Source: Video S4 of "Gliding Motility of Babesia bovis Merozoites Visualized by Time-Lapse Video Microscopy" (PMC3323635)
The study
The authors use time-lapse confocal microscopy of cultured Babesia bovis, a parasite that lives inside cattle red blood cells, to study how its merozoites (the stage that infects red cells) behave outside red cells and on meeting new ones.

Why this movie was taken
It belongs to the part on contact between merozoites and red blood cells. Cultured GFP-expressing B. bovis (Texas strain) in bovine red blood cells were placed on a glass slide and filmed at room temperature; no inhibitor is mentioned for this movie. Green is GFP in the parasites; grey is the transmitted-light image, showing the red blood cells. For this part of the study red cell membranes were stained with the red dye PKH26, but no red is evident in the first and last frames, so it is unsure whether it was used or displayed here. Single panel. Recordings were made at about one frame per second (0.8–1.5); the movie plays at 15.4× real time. No clock is printed. Scale bar 7.5 µm.

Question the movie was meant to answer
What happens to a merozoite and to a red blood cell, including the cell's surface, when the two are in contact?

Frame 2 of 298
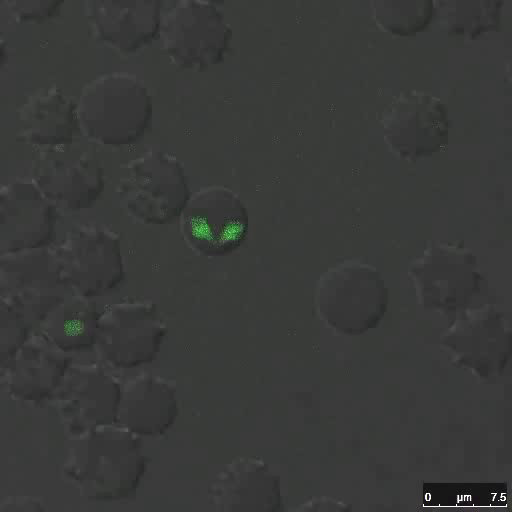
*Babesia bovis* is caught here just before any visible release: two GFP-expressing parasites lie inside one rounded red cell about 6 µm across, converging in a V toward its edge. This is the paired form left when one parasite divides in two, and the daughters probably still touch at their narrow ends. A second red cell, within the crowd, holds a single compact parasite, probably at an undivided stage.

*Babesia* is known from other work to live directly in the red cell cytoplasm, having lost the vacuole formed at invasion. Mature merozoites break out, glide using an actin-myosin motor beneath their membrane, attach to a new red cell, reorient the apical end and secrete adhesins and invasion proteins from apical organelles. The red cell contributes a flexible membrane over a spectrin skeleton, which contact could bend or disturb. The experiment asks what that contact does to both partners.

No free merozoite is visible yet, so this is the baseline. Many uninfected red cells are already spiky (echinocytes), probably from conditions on the slide, while others, like the lone cell near the infected one, are smooth and round. Spikes alone therefore say nothing about the parasite. What would point to it is a change in either kind of cell, new distortion or lost spikes, timed to a merozoite's arrival.

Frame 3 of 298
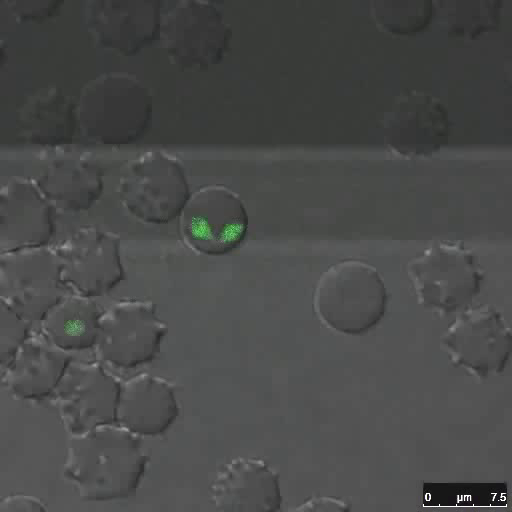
The parasites and their host cells did not visibly change over this roughly one-second step. The paired daughters keep their V-shaped arrangement inside the red cell, and the single parasite in the crowd stays in place, so neither host has ruptured and no merozoite has begun to glide. The GFP stays within the parasite bodies, as expected if their membranes are intact.

The transmitted light brightened partway through the scan, so the sharper spikes on the lower cells are better seen, not newly formed. This firms up the baseline. The host of the pair still has a smooth, unbroken outline even though it holds two parasites and touches a spiky neighbour, and the lone uninfected cell nearby is equally smooth. Spiking is therefore already present in many cells with no visible parasite, which fits a slide-related cause such as ATP loss, pH or contact with glass, though the frames cannot say which.

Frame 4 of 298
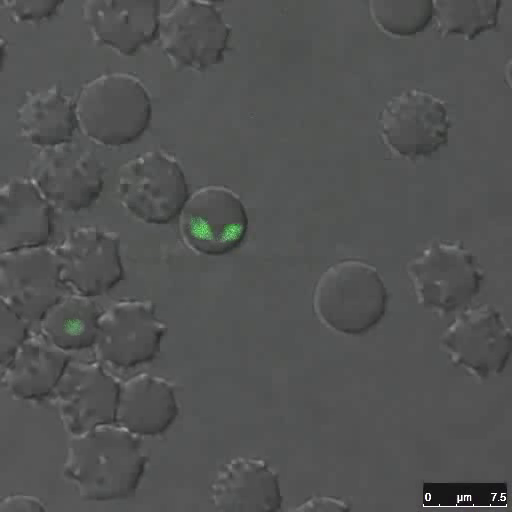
The parasites are still intracellular and quiet. Over this roughly one-second step the paired daughters keep their V inside an intact host, and the single parasite has not moved within its own red cell. No merozoite is free, so no red cell has yet been touched from outside by a parasite.

With the illumination now even, the red cells farther from the parasites can be judged too, and they complete the baseline. A large, smooth, uninfected cell sits directly against a spiky one, and smooth and spiky cells also lie side by side elsewhere. Neighbours in the same medium therefore differ in shape, which suggests that spiking depends partly on each cell's own state, perhaps its age, ATP reserve or membrane lipid balance, and does not simply pass between touching cells. The smooth cells are the most informative potential targets, because any new distortion on them would stand out.

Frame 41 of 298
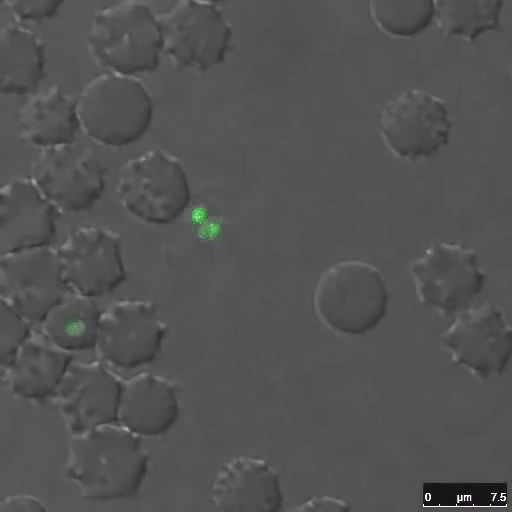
The paired merozoites have been set free, apparently because their red cell lost its contents first. The daughters held their V inside a sharply outlined host through frame 34. In frame 35 the rim was faint, and by frame 36 it was gone, so the collapse took only about two seconds. Both parasites were still in place as it faded. Red cell contrast in transmitted light comes largely from dense haemoglobin, so this suggests that the membrane suddenly became leaky. A ghost could remain unseen: in another recording of this study, with the membrane stained, a round ghost stays behind after the same kind of fading.

In *B. bovis*, loss of perforin-like protein 1 is reported to impair egress without blocking it (PMC10002801). Such a pore-former could explain the leak, but the movie does not identify the cause. The V then opened, and from frame 38 one merozoite swung a few micrometres away from its sister and came back beside her, so they were motile within seconds of the leak. They retain bright GFP, which suggests that their own membranes survived.

The spiky neighbour shows no clear new distortion, and the single parasite remains in its host, so lysis was local.

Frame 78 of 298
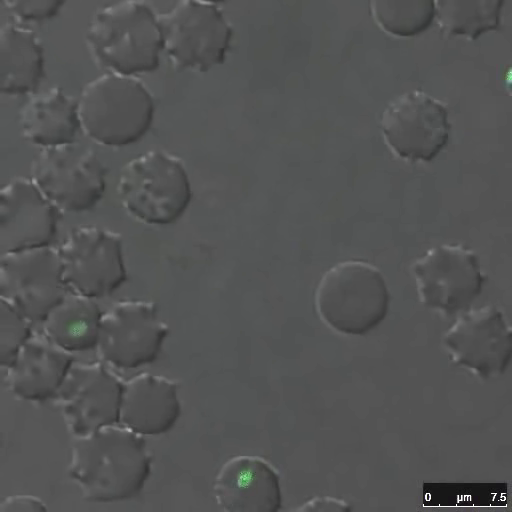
The two sister merozoites have separated and behave differently: one has settled on or in a new red cell, while the other is still travelling and has just touched a first cell. The settler set off at about frame 42 and glided at nearly 3 µm/s. As it brushed a smooth red cell at the crowd's edge, that cell was drawn for one frame (48) into a point with a thin tether toward the parasite, and recoiled by the next. Within about 8 seconds of leaving, the merozoite reached the rim of a spiky cell. It lay inside that outline about 4 seconds later and has stayed there, with a small dent and dark spot on the rim beside it. This fits rapid invasion, although a projected view cannot exclude attachment on top.

The host's spikes vanished around the contact site within a frame or two, while bumps remain on its flank and spiky cells elsewhere kept theirs. Contact or entry is therefore the likely trigger, perhaps through skeleton tension, membrane lipids or ion balance.

The sister waited about 18 seconds, then set off at about 3 µm/s. It passed the lone smooth cell without touching it. At frames 70 and 71 it overlapped the edge of the isolated spiky cell, whose rim was locally reshaped and mostly settled within several seconds. It is now at the field's edge.

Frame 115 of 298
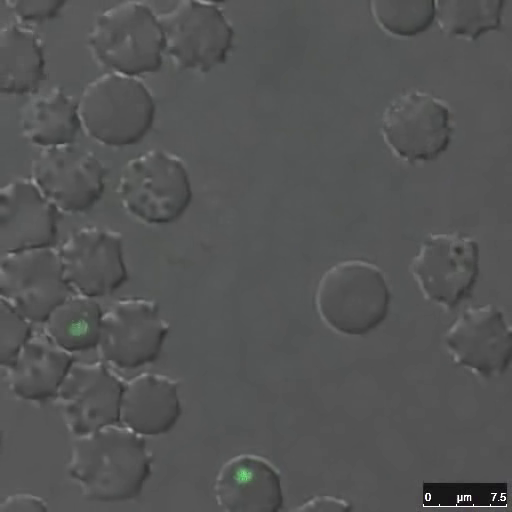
The second merozoite turned back at the field's edge, after about a frame out of view, and it contacts one red cell after another without staying. It first overlapped the isolated spiky cell again, whose outline became smoother and distorted. Within about six frames it was clear of the far rim, leaving a brief notch there. It then reached a second spiky cell several micrometres away, which stretched as the parasite lay over it, and moved off beyond the field. Its weaker GFP during each overlap suggests that it moved out of focus over or under the cells.

The first cell regained its bumpy surface within about 10 to 20 seconds, probably through elastic recovery of the spectrin skeleton. The second keeps a tapered shape and dark spots at the contact site for at least 12 frames, perhaps membrane pits or local skeletal damage. Contact without lasting entry can therefore reshape a red cell, so rounding alone does not prove invasion.

The first merozoite stays within its rounded cell, consistent with completed entry. That cell still carries a few low bumps on its flank, so the loss of its spikes is gradual away from the contact site.

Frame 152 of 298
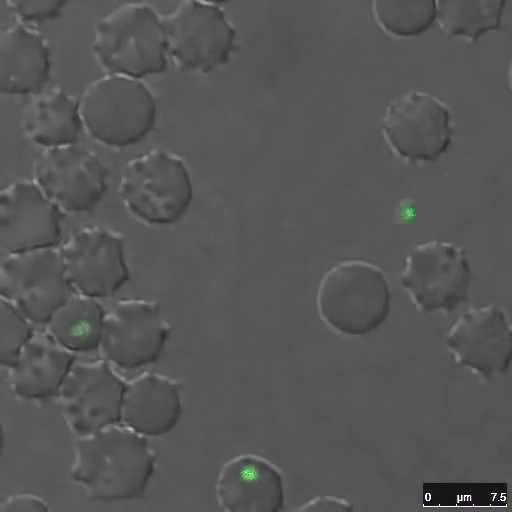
A merozoite has come back into the field and is crossing open ground without touching a red cell. It is probably the wandering sister, though its identity cannot be proved after more than 20 seconds out of view. It appears a little over a third of the way through the interval, passes just clear of the isolated spiky cell and heads toward the gap between the smooth cell and the second cell it had touched. At roughly 0.5 to 0.6 µm/s it is much slower than before. Nearby cells do not drift with it, which favours active gliding, perhaps with weaker motor drive or traction on the glass.

The second touched cell lost its tapered shape within about six frames and is again rounded and spiky, while its dark spots have faded more slowly. This weakens my suggestion of local skeletal damage and favours reversible deformation, perhaps with slowly relaxing membrane dimples.

The first merozoite stays off-centre in its host, whose remaining flank bumps have flattened further. That persistent rounding contrasts with the recovery after passing contact and fits invasion.

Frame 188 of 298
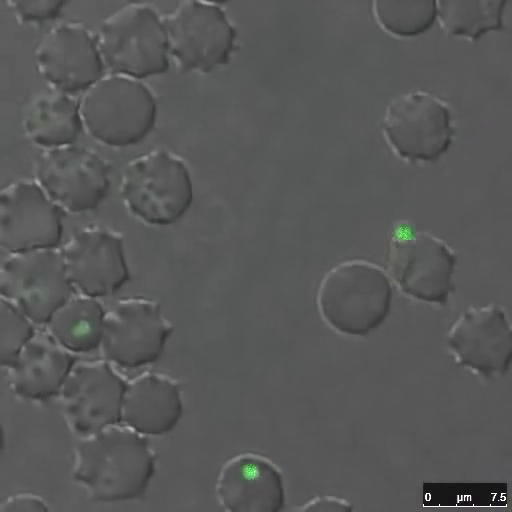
The wandering merozoite has now gripped two red cells, pulling on each and drawing them together. At frames 162 and 163 it lay in the gap, and the smooth cell's edge was drawn to a small point toward it. Within two or three frames the second spiky cell had lost most of its spikes and dark spots, was itself drawn to a point, and met the smooth cell where the parasite had been. The two cells have stayed joined there since. The smooth cell rounded up again, so it was strained only briefly.

The parasite lay within the spiky cell's outline for about 12 frames, then moved to the rim and upward at about 0.25 µm/s, with a thin flap of red cell surface now stretched toward it. Contact has lasted at least 25 frames without lasting entry, although a brief partial entry cannot be excluded in projection. The flap suggests firm adhesion: surface adhesins probably link the membrane to the parasite's actin-myosin motor, so gliding becomes pulling. Tension would also flatten spikes and dimples, which supports reversible deformation. A spiky cell in the crowd also shifted with no visible merozoite nearby, so cell displacement alone is weak evidence of pulling.

The first merozoite remains in its rounded host.

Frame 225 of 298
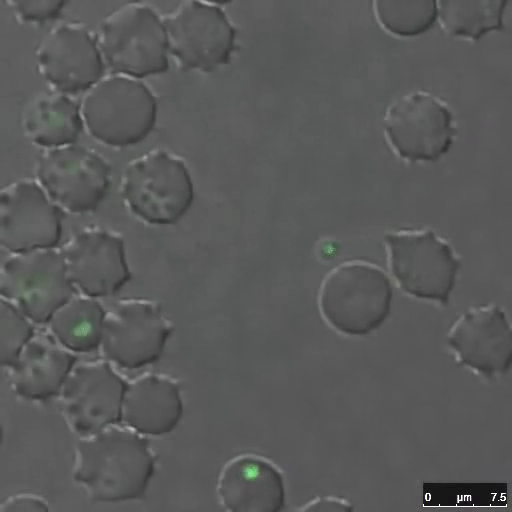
The wandering merozoite has let go of the spiky cell without staying inside it. It held at the end of the flap, almost stationary, for about ten frames. From about frame 197 it moved slowly outward while the flap creased into dark pleats. Around frame 209 the pleats opened into a pointed corner that still reached the parasite, and by frame 213 it was clear of the rim. The corner then had even grey contrast. The cell therefore probably kept its haemoglobin, so the pull folded its surface without rupturing it. Release could reflect adhesins being shed or failing, but the frames cannot tell.

The corner still points toward the departing parasite, although I can see no line joining them now. Slow skeletal recovery could hold this shape, and a tether too thin to see cannot be excluded. The spiky and smooth cells stay joined where the parasite had brought them together.

The merozoite moves away at only about 0.25 µm/s, skirting the smooth cell without deforming it, as weak propulsion or poor traction would give. Its GFP is dimmer inside a halo, probably from a focus change, since its invaded sister remains bright in its rounded host.

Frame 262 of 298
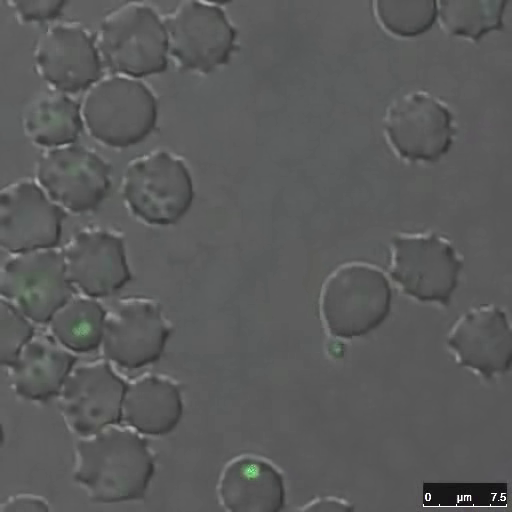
The wandering merozoite has now attached to the smooth red cell and is drawing its membrane far out, a much larger deformation than the small point it raised there before. It travelled round the cell's flank at about 0.3 µm/s. The cell stayed round while the parasite ran close beside it, and only in the last six frames or so, as the parasite turned under the rim and moved away, did the cell become pear-shaped, its narrow end reaching toward the merozoite. The delay suggests that strain appears once adhesion is firm enough for the parasite's motor to pull against it. The parasite remains outside, and the cell keeps its even grey contrast, so this is stretching without visible lysis or entry.

The spiky cell's drawn-out corner has shortened, and small spikes have reappeared there. Recovery as the parasite moved round the smooth cell favours slow elastic relaxation over a tether holding the shape. The two red cells remain joined side by side.

The sister stays in its rounded host.

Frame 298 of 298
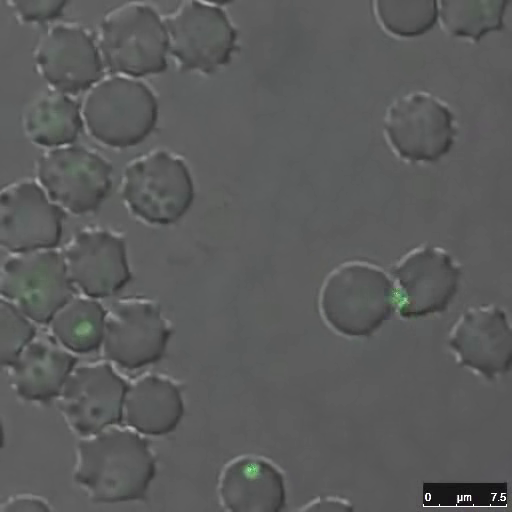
The wandering merozoite has let go of the smooth red cell and gripped the spiky one again, and the movie ends with no entry by this parasite visible. At first the smooth cell's drawn-out tip followed the merozoite around its lower edge at about 0.3 µm/s, then shrank. By about frame 286 the parasite was free and the cell round again, with even grey contrast. The adhesion site therefore probably slid or was renewed across the membrane, and the spectrin skeleton recoiled without visible lysis.

Within six more frames the merozoite reached the spiky cell's lower edge, then moved into the cleft between both cells. There the spiky cell is pinched inward, with a dark fold and fewer spikes beside the parasite. The smooth cell stays round. GFP brightened on this contact, probably because the parasite rose into focus, so brightness alone does not show invasion.

The sister remains in its rounded host. Across the movie, passing contact deforms red cells largely reversibly, whereas that host's rounding persists, which fits invasion.

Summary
Free *Babesia bovis* merozoites move between red cells, probably by actin-myosin gliding, and grip membranes, probably through surface adhesins. A flexible red cell surface over its spectrin skeleton yields to that pull and then recoils. Times assume about one frame per second.

Two sister merozoites lay in one red cell until 34 s, when the host faded within about two seconds, probably by losing haemoglobin. One left at about 42 s at nearly 3 µm/s, tugged a smooth cell for a single frame (48), and reached a spiky red cell at about 50 s. Spikes vanished first around the contact and later on the flank. That parasite stayed to the end in a rounded host, fitting invasion.

The other touched two spiky cells between 70 and 103 s, left the field, and a merozoite, probably the same one, returned at about 129 s. From about 162 s it drew a small point on the smooth cell, brought it against the second spiky cell and pulled a flap from the latter. It was clear by 213 s and drew out the smooth cell near 262 s. It was free by about 283 s and gripping the spiky cell again at 298 s, with no lasting entry seen. The two red cells stayed joined.

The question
The movie answers partly. Contact lets a merozoite grip, pull and release a red cell repeatedly without lasting entry. Smooth and spiky cells alike stretch, notch, fold or lose spikes, and mostly recover within one second to tens of seconds without visible lysis (frames 48, 70, 115, 163, 188, 225, 262 and 298). Passing without contact leaves a cell unchanged. When one merozoite stayed, its host lost spikes and remained round (frames 51 to 298, compared with frame 2), consistent with invasion, though part of that cell lies outside the field. Entry is inferred from a projected view, without a visible junction or membrane label. The frames therefore cannot show apical reorientation, the adhesins involved, or whether membrane is lost or the skeleton altered.

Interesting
1. The egress host faded (frames 34 to 36) while both parasites were still within its footprint. Membrane permeabilisation may therefore precede departure. I am fairly confident of the order, not of the cause. Fluorescent dye entry and haemoglobin loss could be timed, with and without the perforin-like protein, whose loss impairs but does not block *B. bovis* egress (PMC10002801).

2. Sisters from one host differed: one settled quickly, while the other made several contacts over more than three minutes without lasting entry. *B. divergens* merozoites also often grip and deform red cells without invading (PMC6148197). This one may have lacked secreted apical proteins, engaged poorly or met unsuitable cells. Confidence is low, with one pair and a gap in tracking. Many sister pairs could be tracked with apical organelle markers and calcium reporters.

3. The apparently invaded cell lost spikes and stayed round, whereas *Plasmodium falciparum* invasion usually makes the host spiky (PMC4344246). In another recording of this study, a slightly angular cell also became round as a merozoite entered. Entry could change membrane area, lipid balance or cell volume. The rounding is clear, but its cause is uncertain. Three-dimensional imaging with membrane and volume dyes, plus motor inhibition to block entry but allow attachment, would help.

